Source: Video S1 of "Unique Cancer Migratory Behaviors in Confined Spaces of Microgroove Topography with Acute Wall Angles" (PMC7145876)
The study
The authors mould PDMS substrates with microgrooves (100 µm wide, 40 µm high) whose walls meet the floor at angles from 60 to 120 degrees, coat them with fibronectin, and compare how normal and cancerous human mammary epithelial cell lines move along the walls and on flat surfaces.

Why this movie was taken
It is the example of normal MCF10A cells, with no drug treatment described, along a vertical (90 degree) wall; companion movies show other wall angles and cancer lines. Single panel, greyscale transmitted light, no fluorescent marker. Cells were imaged at 10× every 5 min, starting about 24 h after seeding, at 37 °C and 5% CO2. The printed clock runs from 0:00 to 7:05 (hours:minutes) over 86 frames. Scale bar 100 µm. The paper does not say which line or band in the frame is the wall edge, the floor or the top.

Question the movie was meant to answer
How do normal mammary epithelial cells move along a vertical microgroove wall, in speed, direction and shape?

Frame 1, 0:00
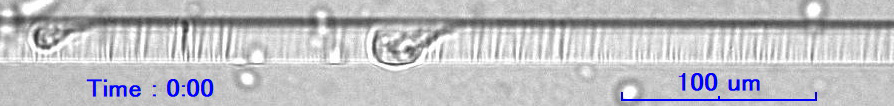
These are MCF10A cells, a non-tumorigenic human mammary epithelial line, crawling as separate individuals on fibronectin-coated PDMS. From other work, such cells grip fibronectin through integrins, push the front forward by actin polymerization (largely Rac and Arp2/3 driven), and use myosin II contraction to haul the body and release the rear. On similar grooves, blocking actin assembly halts MCF10A cells, and inhibiting myosin II costs them their one-way shape and broadens their lamella (PMC5484713). A corner or wall restricts where adhesions and protrusions can form, so it can hold a cell's polarity to one axis. The experiment asks whether a vertical wall does this to normal cells, and how it affects their speed, persistence and shape.

About a day after seeding, two well-separated cells are already attached along the groove edge and visibly polarized. Each has a bulky, rounded body, roughly 15 to 25 µm across in the larger cell, and a thin process tapering the same way along the dark line. This asymmetry suggests the cytoskeleton has aligned with the edge. One frame cannot show which end leads: the broad end may be the front with the taper as a trailing tail, or the taper may be a protrusion exploring ahead. With no contact between them, neither cell is being steered by cadherin junctions with the other.

The bodies lie over a striated band about 20 µm wide between the dark line and a bright far border. A 40 µm wall at exactly 90 degrees should project as little more than a line, so the band looks more like a sloping face, and the true wall angle here is uncertain.

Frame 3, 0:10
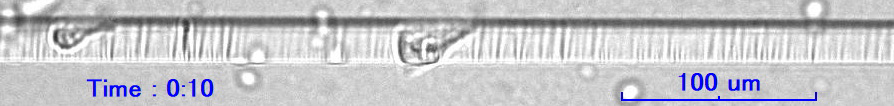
Both cells are migrating along the groove edge with the tapered end leading, which settles the question left open at the start: the taper is the front and the rounded body is the rear. The larger cell's rear advances about 13 µm and the smaller cell's about 10 µm in 10 minutes, in two similar steps, while fixed marks on the substrate stay put. That is roughly 1 µm/min or slightly more, with no pause or turn.

The tapered tips move forward by a similar amount, so protrusion and rear release appear well coupled. Probably actin assembly extends the tip along the dark line, new integrin adhesions hold it, and myosin II contraction pulls the body after it. The larger cell's body becomes squarer and its contents shift as it advances, consistent with contraction and reshaping against the substrate, though its three-dimensional form cannot be read here. Both travel the same way without touching, so contact is not what sustains either cell's polarity.

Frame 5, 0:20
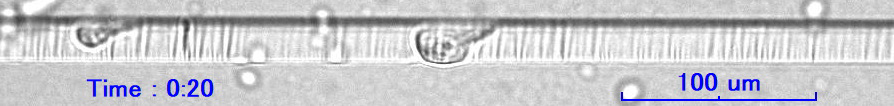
Both cells keep migrating with the taper in front, so the polarity seen earlier is holding: no pause, turn or second front appears. The smaller cell's rear advances about 12 µm in 10 minutes in two near-equal steps. The larger cell's rear covers about 9 µm, perhaps a little less in the second step, while its tip keeps pace along the dark line. Front and rear therefore remain coupled in both.

The larger cell also reshapes. Its squared rear becomes rounded, and a thin, pale flap that reached past the far border of the striated band shrinks by 0:15 and is gone by 0:20. Probably this was a weakly held side protrusion, withdrawn as its adhesions let go and myosin II tension rounded the cortex, though a shifting phase halo could contribute. Losing it would leave protrusion concentrated at the one tip along the edge. The smaller cell, which touches only part of the band, moves at least as fast, so spanning the band is not needed for this speed.

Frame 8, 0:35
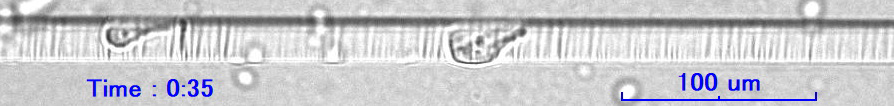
Both MCF10A cells hold the same direction and speed, with rears advancing about 16 to 18 µm in 15 minutes (roughly 1.1 to 1.2 µm/min). Their fronts, however, are no longer in step with their rears. The larger cell's tip extends along the dark line by about 7 µm in the step to 0:30, then slows to about 4 µm in the next. By 0:35 it ends in a dark, blunt knob just off the line, while the rear keeps coming and the body fills the base of the taper, shortening the cell by about 3 µm. Probably actin-driven extension slowed, or the tip lost some adhesion, while myosin II contraction continued. A tip lifting out of focus could also look dark.

The smaller cell does the opposite: its process lengthens and thins until it reaches the thick dark cross-mark, so protrusion slightly outpaces its body. Front-rear coupling is therefore looser over minutes than earlier notes implied, yet net travel stays steady.

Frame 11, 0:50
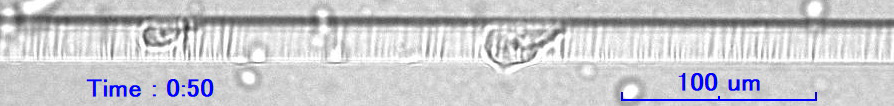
Both MCF10A cells keep migrating in the same direction, and the larger cell's front is back at full pace. Its tip gains about 6, 7 to 8 and then 6 µm per step along the dark line, and the blunt knob is gone by 0:40. The slowing at 0:35 was therefore brief, not the start of retraction. Its rear moves steadily, about 18 µm in 15 minutes, so its length stays within about 2 µm, greatest at 0:45. Probably actin assembly and new adhesion at the tip vary from minute to minute, while myosin II-driven rear release runs more evenly.

The larger body also bulges into a blunt point just past the far border of the band from 0:45, so the side protrusion lost earlier was not a permanent loss. The main axis does not turn.

The smaller cell's rear gains about 17 µm, but its tip only about 13 µm, slowest on reaching the cross-mark at 0:45, so it shortens by about 4 µm. Its body is catching up with a slowed tip, which may have just passed the mark, though the mark's contrast hides it.

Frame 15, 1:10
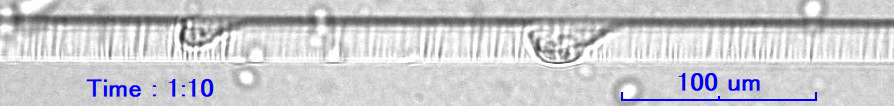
Both MCF10A cells keep their polarity and pace, again without turning: in 20 minutes the larger cell's rear gains about 24 µm (1.2 µm/min) and the smaller cell's about 20 µm (1.0 µm/min). The smaller cell's process emerges beyond the cross-mark by 0:55, supporting the guess that its tip had passed it. Its rear slows slightly until 1:00, then recovers as the body crosses the mark, most of it past by 1:10. This irregularity is therefore neither a barrier nor a cue to repolarize.

The larger cell's tip extends about 27 µm, fastest between 1:00 and 1:05, just as its rear slows, so the cell stretches by about 4 µm. By 1:10 a pointed corner trails beside the dark line while the bulk of the body moves ahead. Probably adhesions there are releasing late under myosin II tension, so rear release is less even than I suggested.

Its side point flattens by 0:55, and the body margin then rounds up along the band's far border. This second failure to keep a protrusion there suggests the border limits sideways spreading, perhaps through the cost of bending around an edge.

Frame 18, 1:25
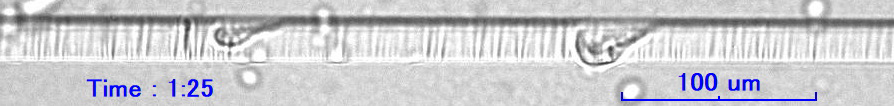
The larger MCF10A cell's rear has let go and is catching up, which supports the late-release reading at 1:10. The trailing corner rounds off by 1:15, and the rear advances about 21 µm in 15 minutes (1.4 µm/min), with about 10 µm of that in the single step from 1:15 to 1:20 (2 µm/min). The tip gains about 18 µm along the dark line, so the cell loses about 5 µm of length in that one step and regains a little by 1:25. Probably rear adhesions gave way and myosin II tension, stored while the cell was stretched, pulled the body forward. Its leading flank steepens at 1:20, then slopes smoothly into the process by 1:25 as the contents rearrange, consistent with the body being pushed or drawn into the front.

The smaller cell does the reverse: its tip outruns its rear slightly, so the process lengthens and the body slims. Its rear clears the cross-mark by 1:15. Both cells keep their direction, with front and rear taking turns setting length.

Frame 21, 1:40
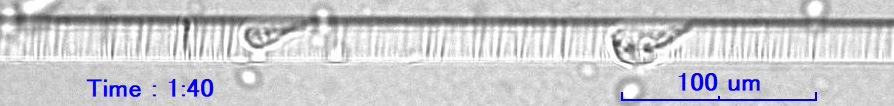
Both MCF10A cells keep migrating along the edge with the process in front, and the larger cell is back to its usual pace after the fast catch-up. Its rear gains about 19 to 20 µm in 15 minutes (1.3 µm/min), with no step as large as that at 1:15 to 1:20. This fits a one-off release of stored tension rather than lasting acceleration. The tip gains about 17 µm, unevenly, so the cell shortens by about 2 µm.

The larger body bunches behind its process: the smooth slope at 1:25 has become a steep shoulder by 1:30, so that streamlined form was transient. The rear then rounds, and its contents keep shifting. Probably myosin II contraction pushes the bulk forward faster than the narrow process can admit it.

The smaller cell's rear advances evenly, about 16 µm, and its tip slightly less, so it no longer lengthens. Its smooth teardrop suggests balanced protrusion and rear release.

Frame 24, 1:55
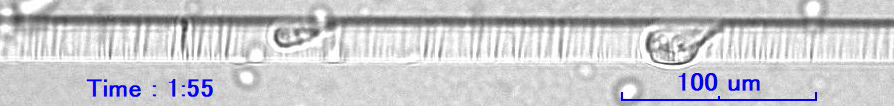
Both MCF10A cells hold direction and speed with the process in front, and rear release is now fairly even in each. The larger cell's rear and tip each gain about 18 µm in 15 minutes (1.2 µm/min) in steps of 5 to 7 µm, so its length does not change. No stretch-and-snap cycle like that at 1:10 to 1:25 recurs, suggesting rear adhesions are letting go about as fast as the front advances.

The larger cell's rear slants at 1:45, lagging on the side near the dark line, then becomes blunt at 1:50 and rounded by 1:55. Probably adhesions there release and cortical myosin II tension smooths the margin. The body stays bulky and the narrow process alone reaches the line, consistent with that edge guiding the front while the bulk follows.

The smaller cell's rear and tip each gain about 15 to 16 µm, and the tip seems to pass a bright particle by 1:55, though glare makes its position uncertain.

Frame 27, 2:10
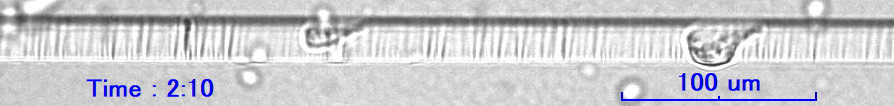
Both MCF10A cells keep migrating with the process in front, but only the smaller one changes length clearly. The larger cell's rear gains about 20 µm in 15 minutes (1.3 µm/min) and its tip about 19 µm, front and rear slowing together from 2:00 to 2:05, so its length shifts by only 1 to 2 µm. At 2:05 its rear margin is straight and slanted, with a corner lagging beside the dark line. By 2:10 that corner has rounded and the rear has taken its biggest step, about 8 µm. The same side lagged at 1:10 and 1:45, so rear adhesions are probably strongest or last to release near that line, and myosin II tension then rounds the cortex.

The smaller cell's process is now clearly past the bright particle. It extends until 2:05, then its tip slows to about 2 µm in the next step while the rear keeps advancing, about 14 µm overall, shortening the cell by roughly 3 µm. Again the front all but pauses without the body stopping or polarity being lost.

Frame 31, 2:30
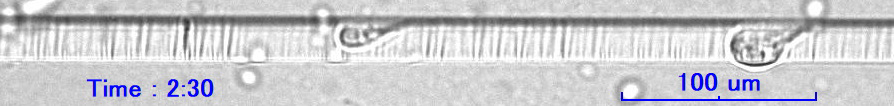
Both MCF10A cells keep migrating with the process in front. The smaller cell's tip stall at 2:10 has ended: its tip gains about 22 µm in 20 minutes against about 18 µm at the rear, so the cell slims and lengthens. Probably actin assembly and fresh adhesion resumed at the tip without repolarization.

The larger cell's rear gains about 23 µm (1.1 to 1.2 µm/min) and its tip slightly more. Its rear slows to roughly 4 µm between 2:15 and 2:20 while the tip keeps going, so the body elongates. It then moves 6 to 7 µm per step and rounds by 2:30, again suggesting late adhesion release followed by myosin II-driven retraction.

This time, however, the lagging corner at 2:20 lies by the band's far border, not the dark line. That weakens my idea that rear adhesions are consistently strongest near the line; the last side to release seems to vary. The streaks inside the body may be substrate striations seen through it rather than cytoskeletal fibres.

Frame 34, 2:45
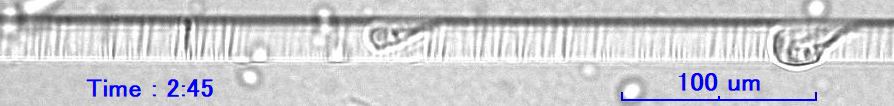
Both MCF10A cells keep migrating with the process in front, and the larger one now moves fast without a stretch-and-snap cycle. Its rear gains about 22 µm in 15 minutes (roughly 1.5 µm/min) in three near-equal steps, and its tip gains about the same along the dark line, so length barely changes. Speed near that of the 1:10 to 1:25 catch-up therefore need not come from release of stored tension; probably actin assembly and new adhesion at the tip are matched by steady, myosin II-assisted rear release. The rear squares off by 2:35 without slowing, so a straight rear margin does not by itself mean strong late adhesion.

The smaller cell's rear slows from about 6 to 4 µm in the last step and becomes angular, while its tip continues, lengthening it slightly. Late rear release is again likely.

Some streaks in the larger body stay fixed as it moves, and striations appear there once it passes, supporting the substrate explanation.

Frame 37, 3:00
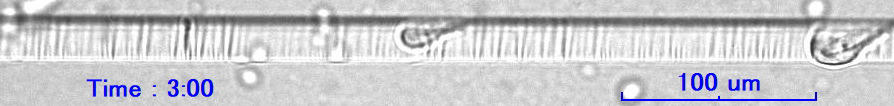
Both MCF10A cells keep migrating with the process in front, and the smaller cell's slow rear at 2:45 has recovered. Its rear gains 5 to 6 µm per step, 16 µm in all, and its tip gains a similar distance, so it stops lengthening. Its rear margin rounds again, which fits late adhesions letting go under myosin II tension rather than any loss of drive.

The larger cell's rear gains about 19 µm in three nearly equal steps (1.3 µm/min), a little below its last pace. Its tip gains about 5, 6 and then 7 to 8 µm, and by 3:00 it is reaching the edge of the view, so its full length will soon be unreadable. Length changes by only a micrometre or so, so protrusion and rear release are close to balanced here.

The larger body bulges slightly past the band's far border throughout, with a smooth, rounded margin. This looks more like a tensioned cortex than active spreading there.

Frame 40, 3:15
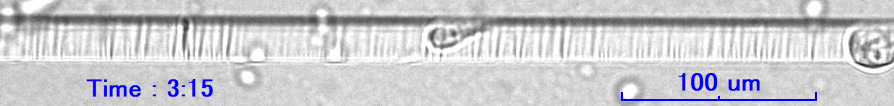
Both MCF10A cells keep migrating in the same direction, but the smaller cell's front slows sharply again. Its tip gains about 6 µm, only about 2 µm from 3:05 to 3:10, then about 5 µm. Its rear gains 5 to 6 µm per step, 16 µm in all, so the body closes up on the process and the cell shortens by 2 to 3 µm. Probably actin assembly or new adhesion at the tip lapsed briefly while myosin II-driven rear release continued. The restart without a turn shows again that polarity outlasts pauses in protrusion.

The larger cell is leaving the view. Its rear still gains about 20 µm (1.3 to 1.4 µm/min), fastest in the first step and slowing afterward. The rear is steep beside the dark line at 3:05, then rounds, consistent with adhesions releasing under cortical tension. By 3:15 the visible part looks almost round, but the process lies out of view, so this does not show loss of the front or mitotic rounding.

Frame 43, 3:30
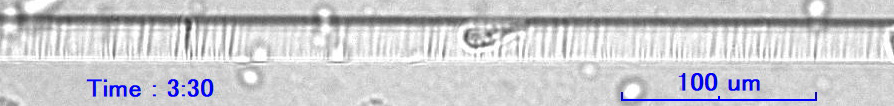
The smaller MCF10A cell's front is extending again, and the cell keeps its polarity. Its tip gains roughly 7, 6 and then 4 µm along the dark line, while its rear gains about 16 µm in all (1.1 µm/min). The cell stretches by about 3 µm until 3:25, then shortens slightly. Probably actin assembly and adhesion resumed in a burst, then slowed while myosin II-assisted rear release continued.

The larger cell has almost left the view, its rear still gaining about 6 µm per step (1.2 to 1.3 µm/min), so it keeps the pace reached at 3:15. The rear straightens by 3:25, and at 3:30 its visible part slants, the side beside the dark line trailing. Late adhesion release there is again plausible, although the lagging side has varied before and its front is out of view.

Faint curved outlines appear at two places on the flat surface far from the band, one from 3:20 and the other near where fainter arcs showed at 2:45 and 2:50. They are probably the lamellae of cells just outside the view, but too little is visible to be sure.

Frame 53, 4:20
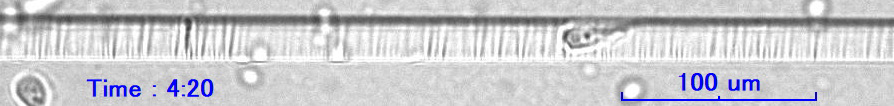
The remaining MCF10A cell on the groove keeps its polarity after the larger cell has left the view. Its rear gains about 50 µm in 50 minutes (1.0 µm/min) and its tip about 54 µm along the dark line. The tip nearly pauses once more, gaining only about 2 µm from 3:30 to 3:35 as the cell shortens by 3 to 4 µm, then extends about 7 to 8 µm per step to 3:45. From about 3:55 length varies by only a micrometre or two, so actin-driven protrusion and myosin II-assisted rear release are probably close to balanced. The rear is angular at 3:40, rounds by 3:55, and is angular again at 4:20 without slowing, again showing that rear shape alone does not report adhesion strength.

One of the faint outlines at 3:30 was indeed a cell entering on the flat surface; the other disappears. The newcomer extends and withdraws its rim repeatedly: it is broad at 3:45, gone at 3:50, back by 3:55 and a smooth arc at 4:00, then fades as the cell becomes a compact oval. This is probably a lamella that ruffles or retracts within about 5 minutes. The cell drifts only about 0.3 µm/min from 3:55 and forms no lasting taper. That contrast fits the edge stabilizing one axis, though one flat-surface cell cannot establish it.

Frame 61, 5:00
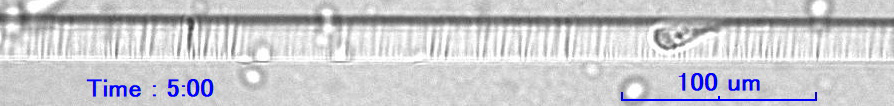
The groove MCF10A cell is now close to steady migration, with the same polarity and no pause. Its rear gains about 46 µm in 40 minutes (1.1 to 1.2 µm/min) and its tip nearly the same along the dark line, so length stays within about 34 to 36 µm. The rear outline still alternates between rounded and slightly angular, for example with a corner at 4:30, without any lasting slowdown. A dark spot inside keeps a nearly constant distance from the rear. The contents are therefore carried forward as a unit, without the bunching seen in the larger cell. Probably new adhesion at the front, myosin II contraction and rear release are closely matched.

The flat-surface cell first drifts along the groove direction, then turns away and leaves the view by 5:00. Its near margin retreats in two bursts separated by a stall from 4:35 to 4:45, so it was less stationary than I described. Its turning supports the edge as a guide for persistence, but it remains a single comparison.

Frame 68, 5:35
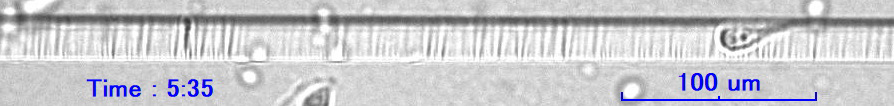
The groove MCF10A cell is still in near-steady migration, keeping its tapered front along the dark line. Its rear and tip each gain about 35 µm in 35 minutes (1.0 µm/min), at close to 5 µm per step with no stall or snap. It shortens by about 2 µm until 5:10 and regains most of that by 5:25. Front adhesion and myosin II-assisted rear release are probably closely matched. The internal dark spot keeps a fixed distance from the rear; it may be a nucleolus, which would mean the nucleus travels well behind the process.

A cell enters the flat surface from outside the view, moving toward the band; whether it is the one that left earlier is unknown. Its front comes in pulses: a broad curved rim appears at 5:15, is mostly withdrawn by 5:20, and spreads again from 5:25 to a wide arc at 5:30. By 5:35 a dense, wedge-shaped body follows, and the front has slowed from about 0.8 to 0.4 µm/min. This is probably an actin-rich lamella that extends, loses its hold and extends again. Unlike the narrow process on the groove, it spreads sideways, as expected where no edge confines adhesion.

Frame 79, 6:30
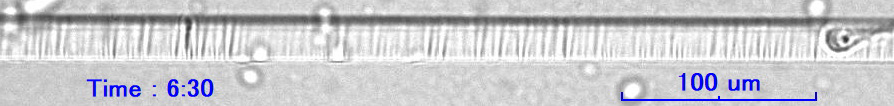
The MCF10A cell on the groove keeps near-steady migration with its process along the dark line, while the flat-surface cell turns back. The groove cell's rear gains about 54 µm in 55 minutes (1.0 µm/min). The cell shortens by about 2 µm until 6:00 and then regains this, its tip reaching the edge of the view between 6:25 and 6:30. Such small swings probably reflect slight mismatches between actin-driven protrusion and steady, myosin II-assisted rear release. Two dark spots stay a nearly fixed distance from the rear, consistent with nucleoli in one nucleus.

The flat-surface cell comes within a few micrometres of the band by 5:45 as a rounded body, its broad rim now facing along the groove. It then moves that way and away from the band, leaving view by 6:00. Its lamella probably shifted to a new side and steered the turn. The border may have deflected it, but a spontaneous turn is equally possible; it never touched the groove cell.

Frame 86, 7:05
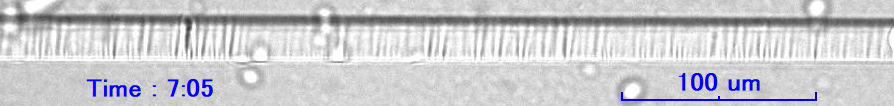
The last MCF10A cell on the groove keeps its direction until it leaves the view, process first along the dark line. Its rear gains about 35 µm in 35 minutes (1.0 µm/min), slightly faster between 6:35 and 6:45, with no stall or snap. Steady myosin II-assisted rear release probably continues, though the tip is out of view and its coupling cannot be checked.

The body does reshape: its smooth slope into the process becomes a blunt shoulder by 6:40, and the body looks bulkier by 6:50. So this cell also bunches behind its process, as the larger one did, without slowing. The main dark spot keeps its distance from the rear, so the contents, probably including the nucleus, still travel as a unit.

Over the movie, both groove cells kept one front and never reversed while in view, averaging about 1.25 µm/min in the larger and 1.0 µm/min in the smaller, with modest changes in length and body shape. This fits the groove edge stabilizing polarity, but two cells and brief flat-surface comparisons cannot prove it, and nothing here isolates a 90 degree angle as the cause.

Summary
Two MCF10A cells crawl singly along the groove edge, each with a narrow process in front on the dark line and a bulky body behind. Probably actin assembly and fibronectin adhesion extend the process while myosin II hauls the body and frees the rear; no marker shows these, but on similar grooves blocking actin assembly halts MCF10A cells and inhibiting myosin II costs them their one-way shape (PMC5484713). Front and rear are loosely coupled. The larger cell's tip slows at 0:35 and recovers by 0:40; it stretches by about 4 µm from 1:05 to 1:15, then its rear snaps forward about 10 µm by 1:20. Later length changes are milder, and from 2:30 to 2:45 it moves fast (about 1.4 µm/min) without a snap. It leaves the view just after 3:30. The smaller cell's tip nearly pauses at 2:10, 3:10 and 3:35 without loss of polarity. From about 4:00 it moves almost steadily, its internal spots keeping their distance from its rear, and reaches the edge of the view at 7:05. On the flat surface, visiting cells (3:30 to 5:00, 5:10 to 6:00) repeatedly extend and withdraw broad rims and turn.

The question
Partly answered. Along this wall, both cells move one way without reversing while in view. From 0:00 to 3:30 the larger cell's rear covers about 260 µm (1.25 µm/min); from 0:00 to 7:05 the smaller one's covers about 440 µm (1.0 µm/min). Both remain teardrop-shaped, process leading, while length fluctuates by a few micrometres and the body outline changes. Frames 0:00, 1:10, 2:30 and 3:30 show this for both, and 7:05 completes the smaller cell's track. One-way travel of non-cancerous cells along groove walls was reported before (PMC5484713). The movie cannot show that a 90 degree angle causes it: it has two groove cells, brief flat-surface comparisons and no other angle. The angle itself is doubtful. The striated band is about 20 µm wide, close to what a 40 µm wall sloping at 60 or 120 degrees would project (23 µm); the companion cancer-cell movie labelled vertical shows only a narrow line, and three companions labelled obtuse or acute show similar wide bands. Which line is floor or top is unidentified.

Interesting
1. Body speed is buffered from tip slowdowns (0:35, 2:10, 3:10, 3:35). Adhesions behind the tip, or stored tension, may keep pulling. The decoupling is fairly certain, the mechanism is not. In another non-cancerous epithelial line, groove walls suppress mature focal adhesions (PMC5484713), so adhesions here may turn over fast. Image paxillin and myosin II, measure traction, and inhibit Arp2/3 or myosin II separately.

2. The process stays on the dark line throughout while the body bulges over the striated band. The edge may concentrate adhesion and hold one front. The position is certain, its cause is not. Reconstruct the cells by confocal microscopy with labelled actin and substrate, which would also settle the wall angle, then compare rounded edges and flat fibronectin lines.

3. The smaller cell follows the larger one's path in the same direction, about 175 µm behind at 0:00 and 215 to 220 µm near 3:30. It may be reading a trail: MDCK cells leave fibronectin and laminin footprints that make later cells move more persistently (PMC8257581). Two cells sharing a direction could be chance, and I consider this speculative. Score the directions of many isolated and following cells, stain for deposited fibronectin and laminin, and repeat on cell-conditioned and fresh grooves.

